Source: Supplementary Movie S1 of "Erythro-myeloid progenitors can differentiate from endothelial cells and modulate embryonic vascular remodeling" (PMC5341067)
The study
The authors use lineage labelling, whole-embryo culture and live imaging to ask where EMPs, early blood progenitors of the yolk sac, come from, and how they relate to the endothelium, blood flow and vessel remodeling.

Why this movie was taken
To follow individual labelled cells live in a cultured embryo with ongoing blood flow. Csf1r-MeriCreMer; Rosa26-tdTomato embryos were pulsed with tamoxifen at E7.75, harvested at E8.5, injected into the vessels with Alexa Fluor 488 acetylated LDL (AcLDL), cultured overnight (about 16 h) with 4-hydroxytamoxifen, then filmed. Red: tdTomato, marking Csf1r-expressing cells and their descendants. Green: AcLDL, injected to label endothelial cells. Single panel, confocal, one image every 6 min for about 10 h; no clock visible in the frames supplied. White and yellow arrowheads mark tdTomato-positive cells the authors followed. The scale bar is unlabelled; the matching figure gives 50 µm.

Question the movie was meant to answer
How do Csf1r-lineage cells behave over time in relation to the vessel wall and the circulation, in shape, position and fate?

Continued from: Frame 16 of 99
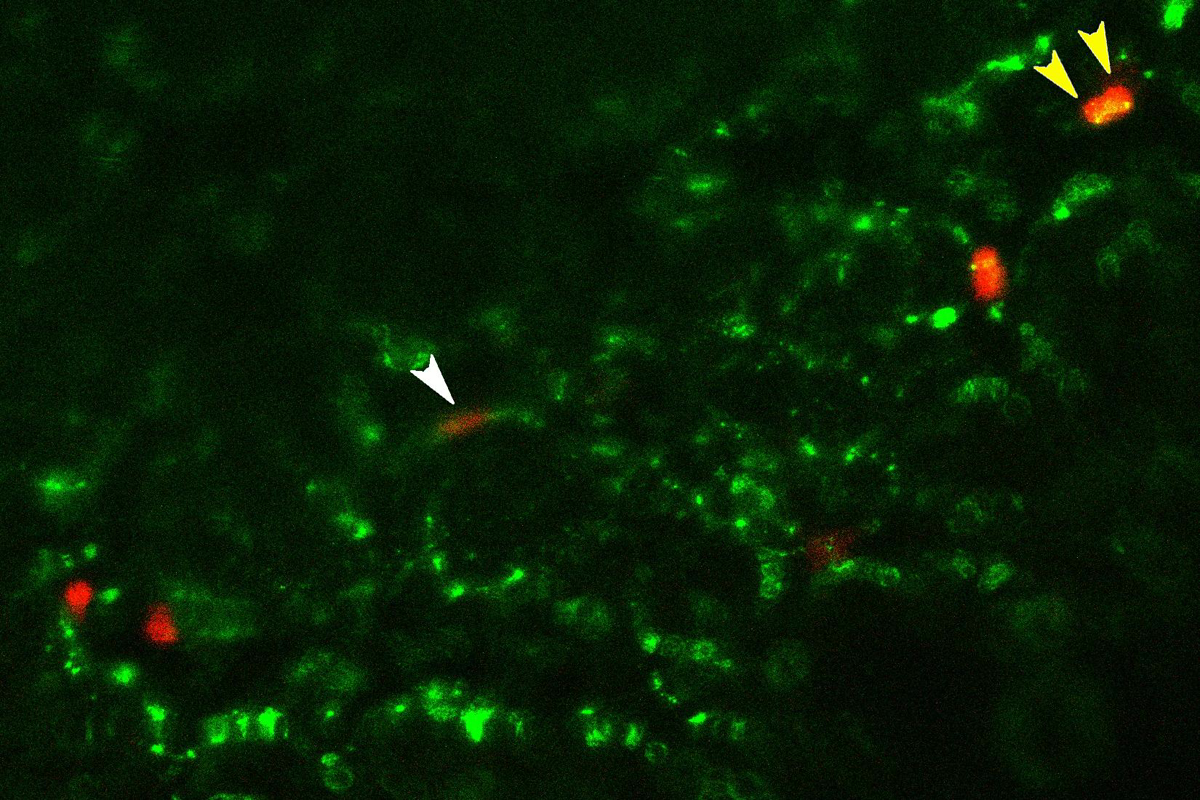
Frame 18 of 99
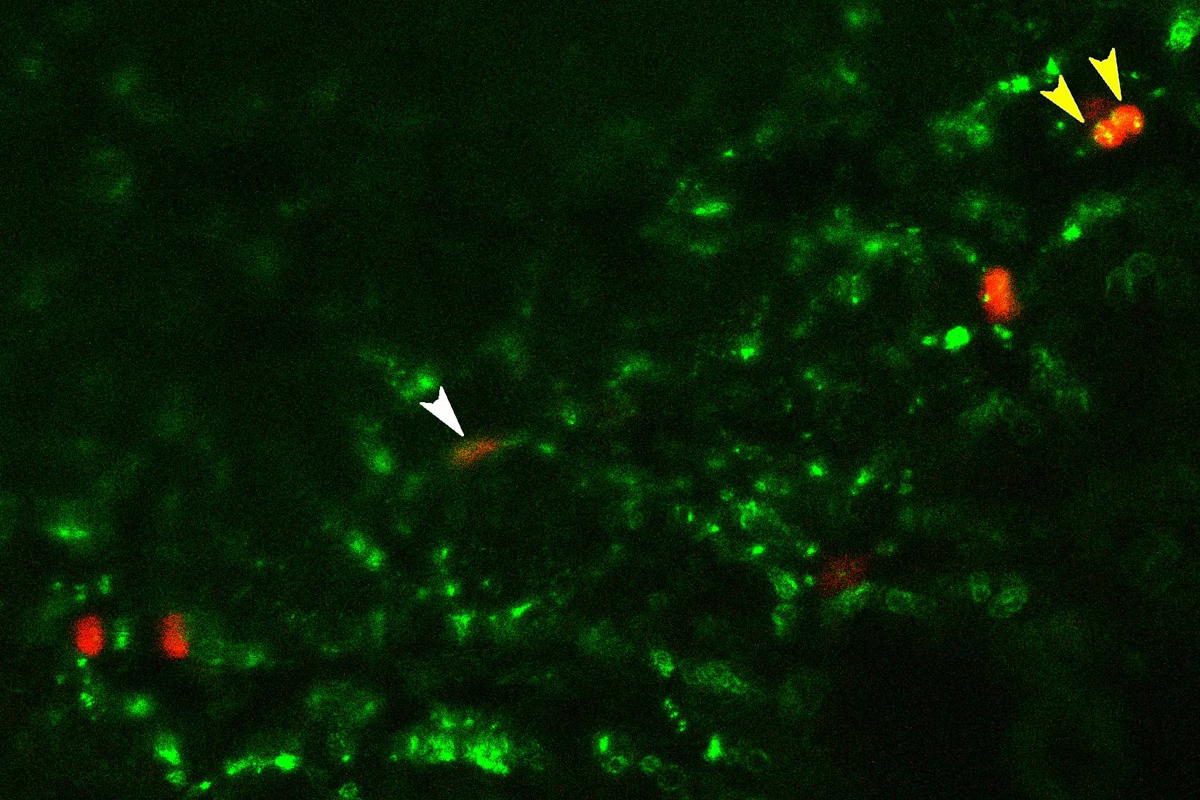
A labelled cell is crawling past the yellow-arrowed pair. The dim third tdTomato cell, which approached from beyond the far lobe, now lies over the near side, having moved about 15 µm along the pair in 12 minutes. Movement at a slightly different depth, far slower than blood flow, suits a motile progenitor or macrophage. Under it, the yellow-arrowed cells again look like two rounded bodies in contact, with AcLDL puncta in both. The loss of the waist in the last note was therefore brief, probably from tilting, pressing together or a section that missed the cleft. Two cells are favoured, but a single lobed cell and neighbours in contact are not excluded.

The unarrowed compact cell shortens and then lengthens, while the two labelled cells at the far end of the field, and an AcLDL-positive structure between them, flatten and elongate in step with it. Distant cells would not share cortical cycles, so tissue movement during scanning probably causes this, and I was wrong to infer a flexible cortex. The inner of those two far cells also changes place relative to its neighbour, which distortion alone would not explain if it lasts.

The white-arrowed cell stays thin and wall-aligned. Some round cells nearby rearrange or leave the section.

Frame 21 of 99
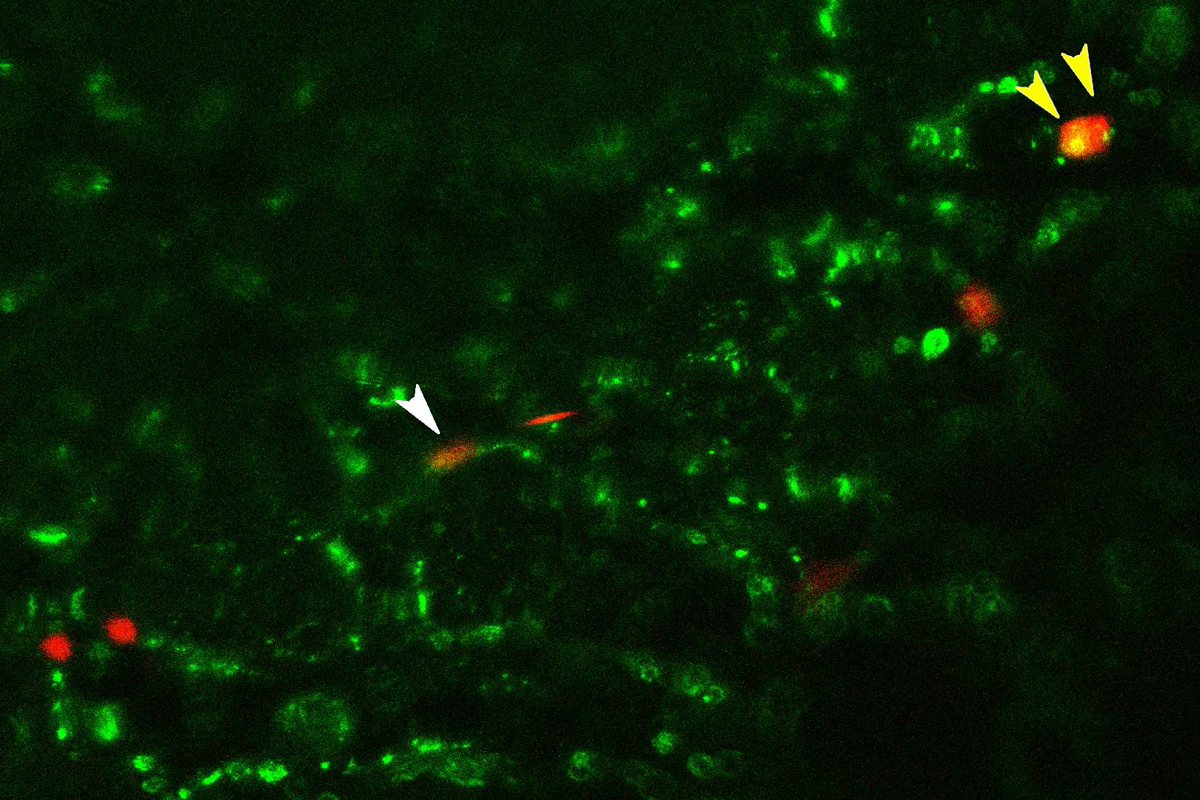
The inner tdTomato cell at the far end of the field is crawling. Over these 18 minutes it moves about 16 µm relative to its labelled neighbour and keeps moving away from the AcLDL-positive structure beside it, while the neighbour holds its site. A speed near 1 µm/min suits a motile progenitor or macrophage and is far below flow. Neither cell shows clear internal AcLDL. The third labelled cell beside the yellow-arrowed pair also moves on, past the near lobe, and then leaves the section, so motility is not confined to one cell.

The vessels probably also carry labelled cells in the blood: a thin tdTomato sliver appears beside the white-arrowed cell in the latest frame only. A cell crossing the lumen during the scan would be captured as just such a slice, although a flat endothelial cell briefly entering the section would look similar. In other yolk sacs, Csf1r-lineage cells travel in flow or roll far faster than this frame rate can follow (PMC5758709).

The white-arrowed cell is slightly thicker, with AcLDL along it, but remains joined to its AcLDL-positive strand. This could begin rounding, yet could also be tilt. The yellow-arrowed pair compresses into one compact body with no clear waist, so I overstated its returning waist as evidence for two cells. Division remains unproven.

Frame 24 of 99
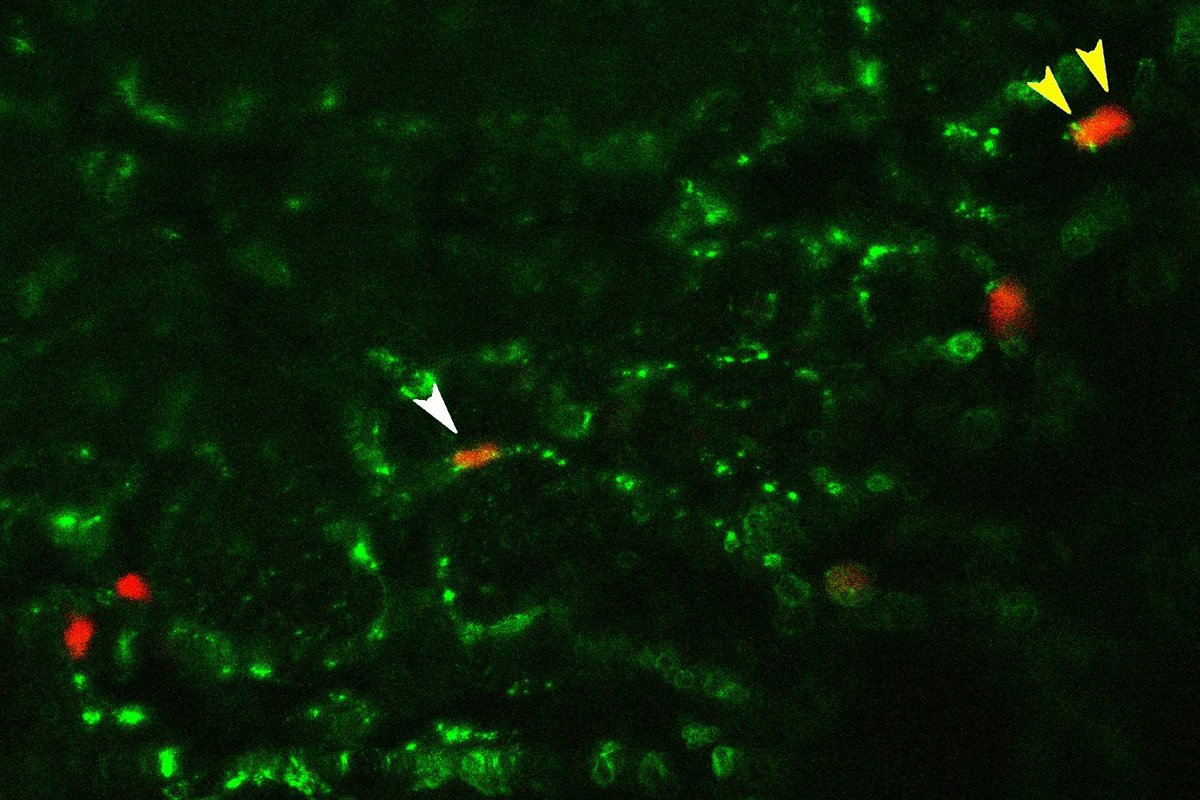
The inner tdTomato cell at the far end of the field is probably crawling. Over the last 12 minutes it shifts steadily away from the AcLDL-positive strand beside it while lengthening and becoming angular. Its labelled neighbour moves mostly with the tissue, so the pair changes orientation rather than continuing to converge. This strengthens the case for slow migration, which suits a progenitor or macrophage, though uneven tissue deformation could contribute.

Near the ring-like cells, a dim, blurred tdTomato cell resolves into a round cell with an AcLDL rim. Some round cells may therefore belong to the Csf1r lineage, and I was too quick to group them as erythroblasts; overlap with an unlabelled cell remains possible.

The sliver beside the white-arrowed cell is absent in every later frame, consistent with brief passage in flow. The white-arrowed cell stays elongated along its AcLDL-positive strand, so last time's thickening has not progressed to rounding. The yellow-arrowed body remains compact without a waist, leaving division unproven.

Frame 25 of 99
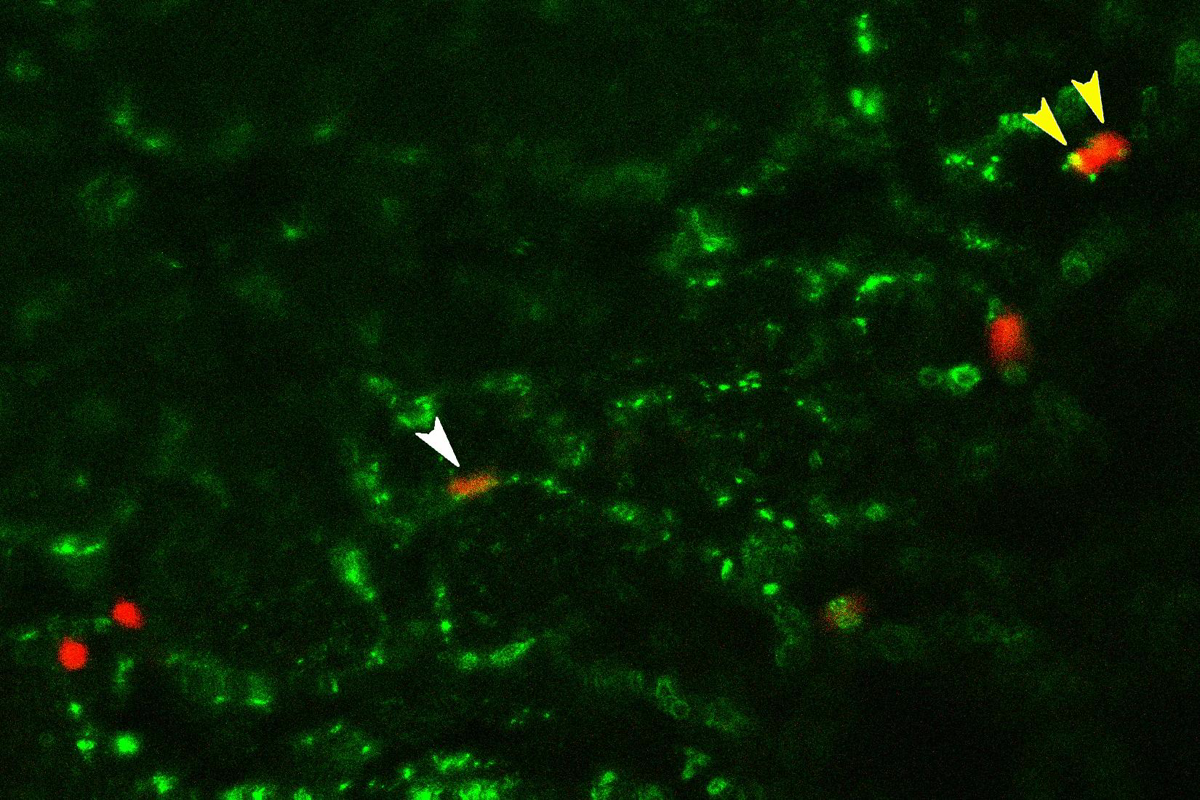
The two labelled cells at the far end of the field both look rounder, but tissue movement during the scan is a likelier cause than contraction. The cell nearest the edge of the plexus was elongated only in the last frame, when an AcLDL-positive structure level with it was stretched too, and it keeps its site to within a few micrometres. Nothing here requires it to have lost an adhesion. Its inner partner, which had been crawling, loses its angular outline and moves little relative to the tissue. One 6-minute step is too short to tell whether it has stopped.

The yellow-arrowed body is two-lobed again, with AcLDL concentrated at the near end. Such switching within 6 minutes still fits either two attached cells or one changing section, so it adds no proof of division.

In the round double-labelled cell, dim tdTomato now extends beyond a smaller AcLDL-positive ring, weakening my suggestion that both belong to one cell. The white-arrowed cell stays elongated along its strand, without rounding or release.

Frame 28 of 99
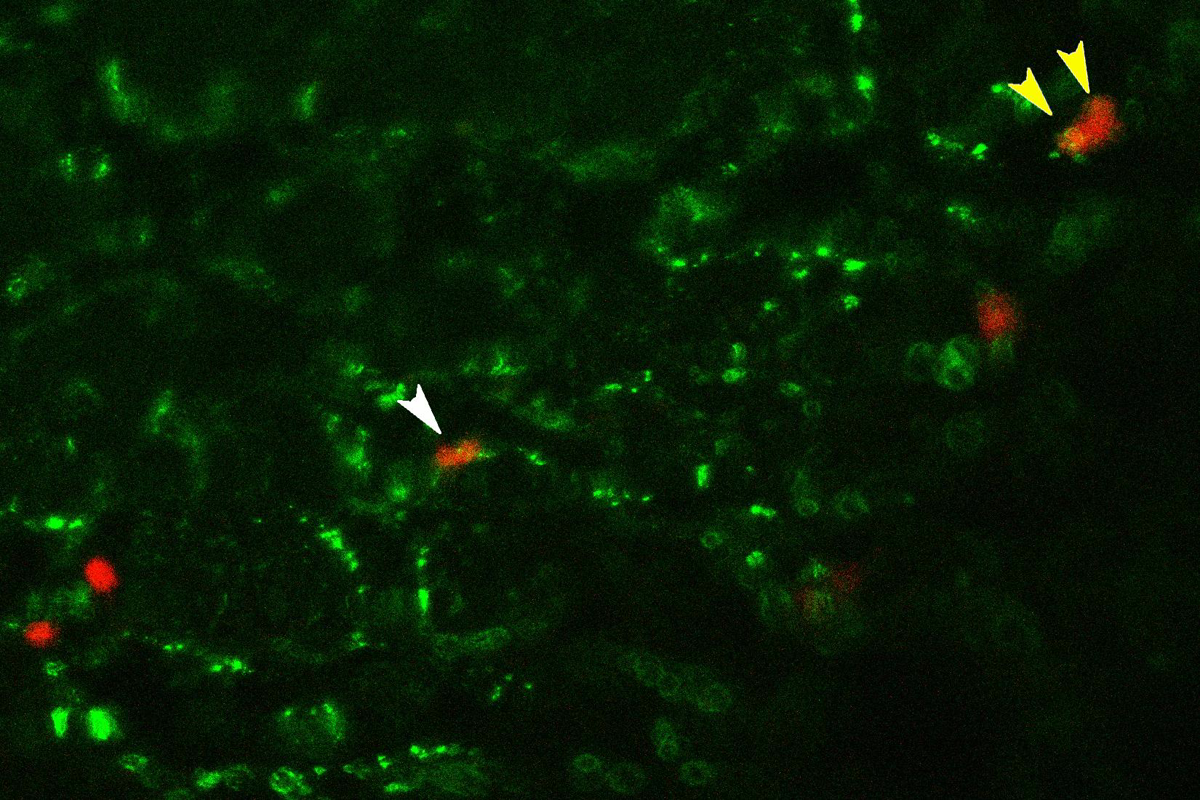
The circulation is probably carrying labelled cells past the anchored ones. A small tdTomato sliver appears below the white-arrowed cell, then a longer, tapered streak crosses near a distant AcLDL-positive structure; each is present in only one frame. Cells moving during the slow scan would be smeared like this, and the second event strengthens the case for flow, although a thin endothelial cell briefly in section remains possible. Neither streak comes from a tracked cell, so the frames do not show release.

The inner labelled cell at the far end keeps crawling, more slowly. It ends these 18 minutes about 13 µm farther from the compact AcLDL-positive structure below it, in the direction it has followed for about 100 minutes. Its spacing from its neighbour fluctuates because scanning distorts both outlines, but the net path is one-way, roughly 70 µm in all. That is real migration, as expected of a progenitor or macrophage patrolling the wall or the tissue around it.

The tdTomato at the round double-labelled site spreads into two dim, blurred patches among AcLDL-rimmed cells. This fits one or two out-of-focus labelled cells lying over unlabelled ones, so my double-labelled cell now looks like a chance overlap. The white-arrowed cell keeps its place along the wall, with AcLDL over its body but no progressive rounding. The yellow-arrowed body stays compact with AcLDL at its near end.

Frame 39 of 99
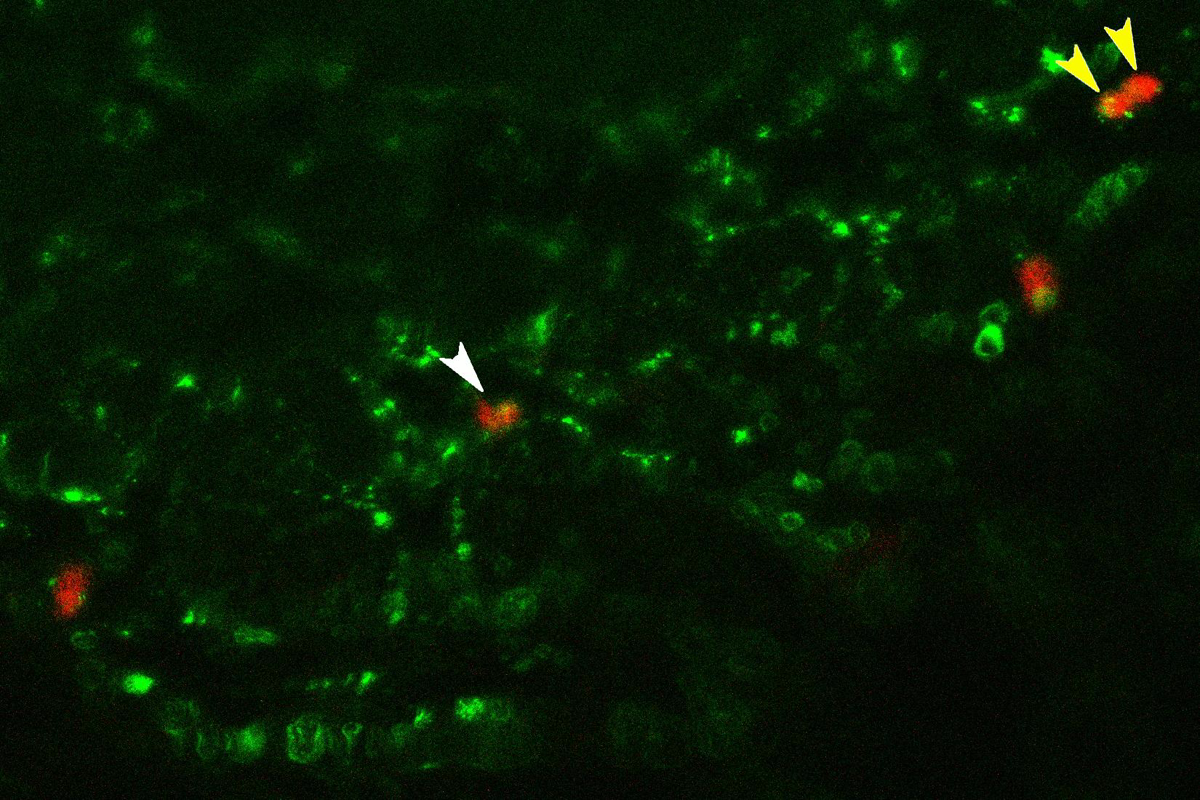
The crawling tdTomato cell at the far end of the field disappears. It is bright, then blurs, then is gone within 12 minutes, while its partner nearer the edge is sharp in the very frame where it is first missing. The partner later dims and returns at its expected place once tissue drift is allowed for, but the crawling cell does not come back with it. It has probably crawled to another depth or entered the blood; no exit into a lumen is visible.

The white-arrowed cell contracts along the wall. Its length falls from about 29 to 21–26 µm and its body thickens, after swelling briefly early in the interval. AcLDL gathers into a cap on one side, and the outline is notched in the last two frames. Cortical contraction at the start of rounding would do this; the cell keeps its place by the wall.

The yellow-arrowed body becomes two-lobed with a deeper waist than at any earlier time, and it is longer overall, with AcLDL mainly in the near lobe. This fits two cells beginning to part, or one cell now constricting in division. The unarrowed compact cell fades and returns with AcLDL at one end, so it stayed put while focus shifted.

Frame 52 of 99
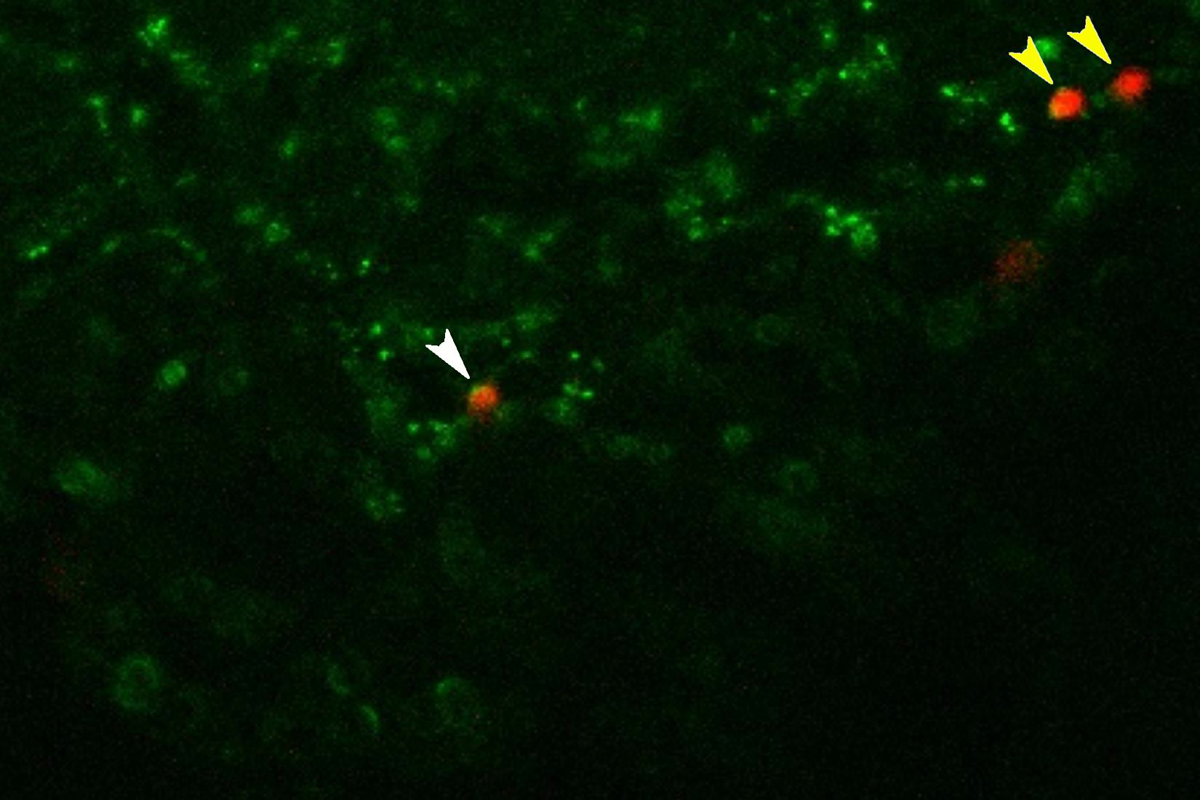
The white-arrowed cell is rounding up at the vessel wall, as expected if a hemogenic endothelial cell becomes a blood progenitor. Over about the first 24 minutes its notched, elongated body shortens into a compact one. It then stays nearly spherical for almost an hour, so the shortening and thickening I described look like one gradual transition. It keeps AcLDL, mostly as a cap on one side, and remains beside the same AcLDL-positive endothelium, so it has not been released. Cortical contraction and loss of wall adhesion probably drive this, although an end-on section through a tilted cell could contribute.

The yellow-arrowed cells part into two round bodies, mostly within the first 36 minutes and then more slowly, leaving a clear gap. There are certainly two cells now, but this does not show when they became two: division may have finished hours ago with the daughters staying attached, or the last deep constriction may itself have been cytokinesis. They could also have begun as neighbours. The AcLDL-bearing near cell moves more, toward nearby AcLDL puncta, suggesting active migration. The compact cell and the one at the far edge blur or fade with their surroundings, probably through a depth change rather than release.

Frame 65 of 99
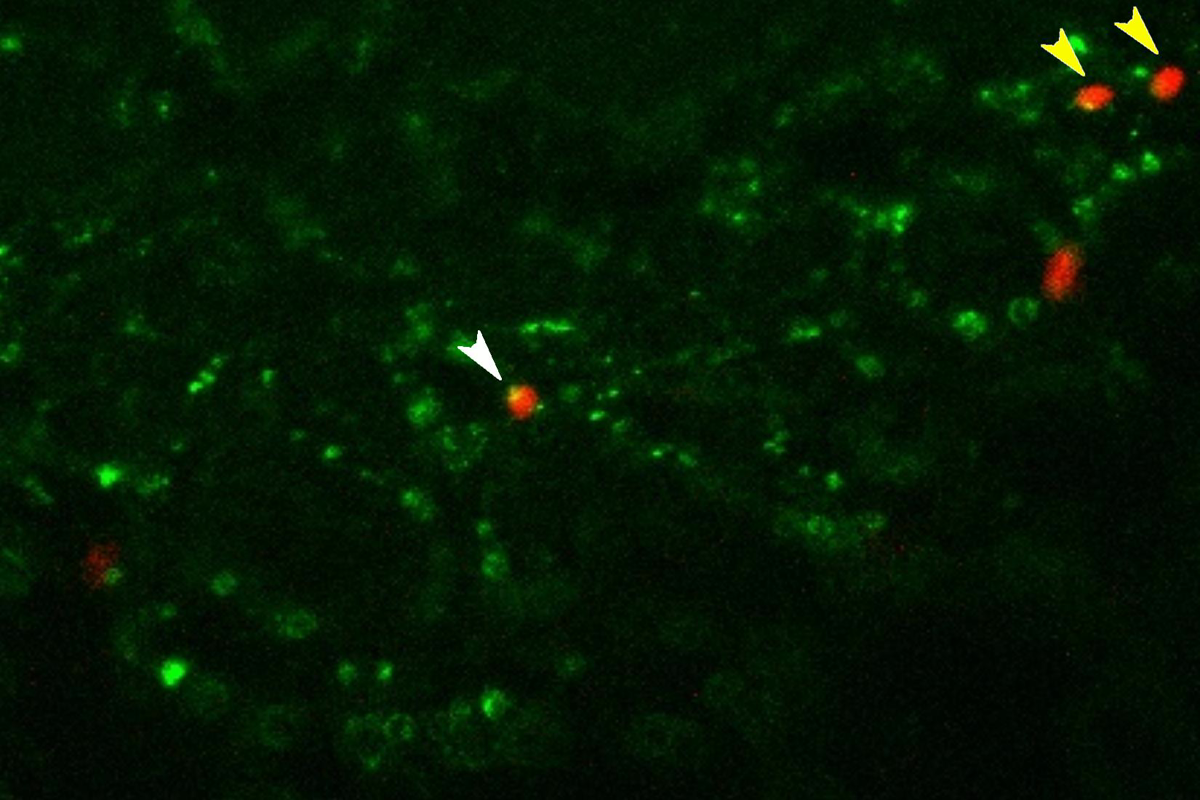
The white-arrowed cell stays rounded but attached for another 78 minutes, so rounding and release are separate steps here. Apart from a slight oval phase midway, it keeps its compact body and AcLDL cap, and it drifts with the AcLDL-positive endothelium beside it. Residual adhesion to the wall probably holds it, as would be expected of a hemogenic cell not yet shed.

A round tdTomato cell appears in one frame only, along the plexus from the yellow-arrowed cells, and a fainter patch appears once beside the far-edge cell. These are probably passing or briefly settling blood-borne cells.

The yellow-arrowed cells widen their gap only slightly, mostly in the second half. The near cell becomes a flatter oval and still carries AcLDL. It no longer moves more than nearby AcLDL puncta, so the migration I suggested is not sustained, and tissue stretch could explain the extra separation.

The unarrowed compact cell sharpens into an elongated body with AcLDL near one end, between AcLDL-rimmed cells that also hold their places along a curve, probably a vessel margin. The far-edge cell also returns, though dimly, which supports a depth change rather than release for both.

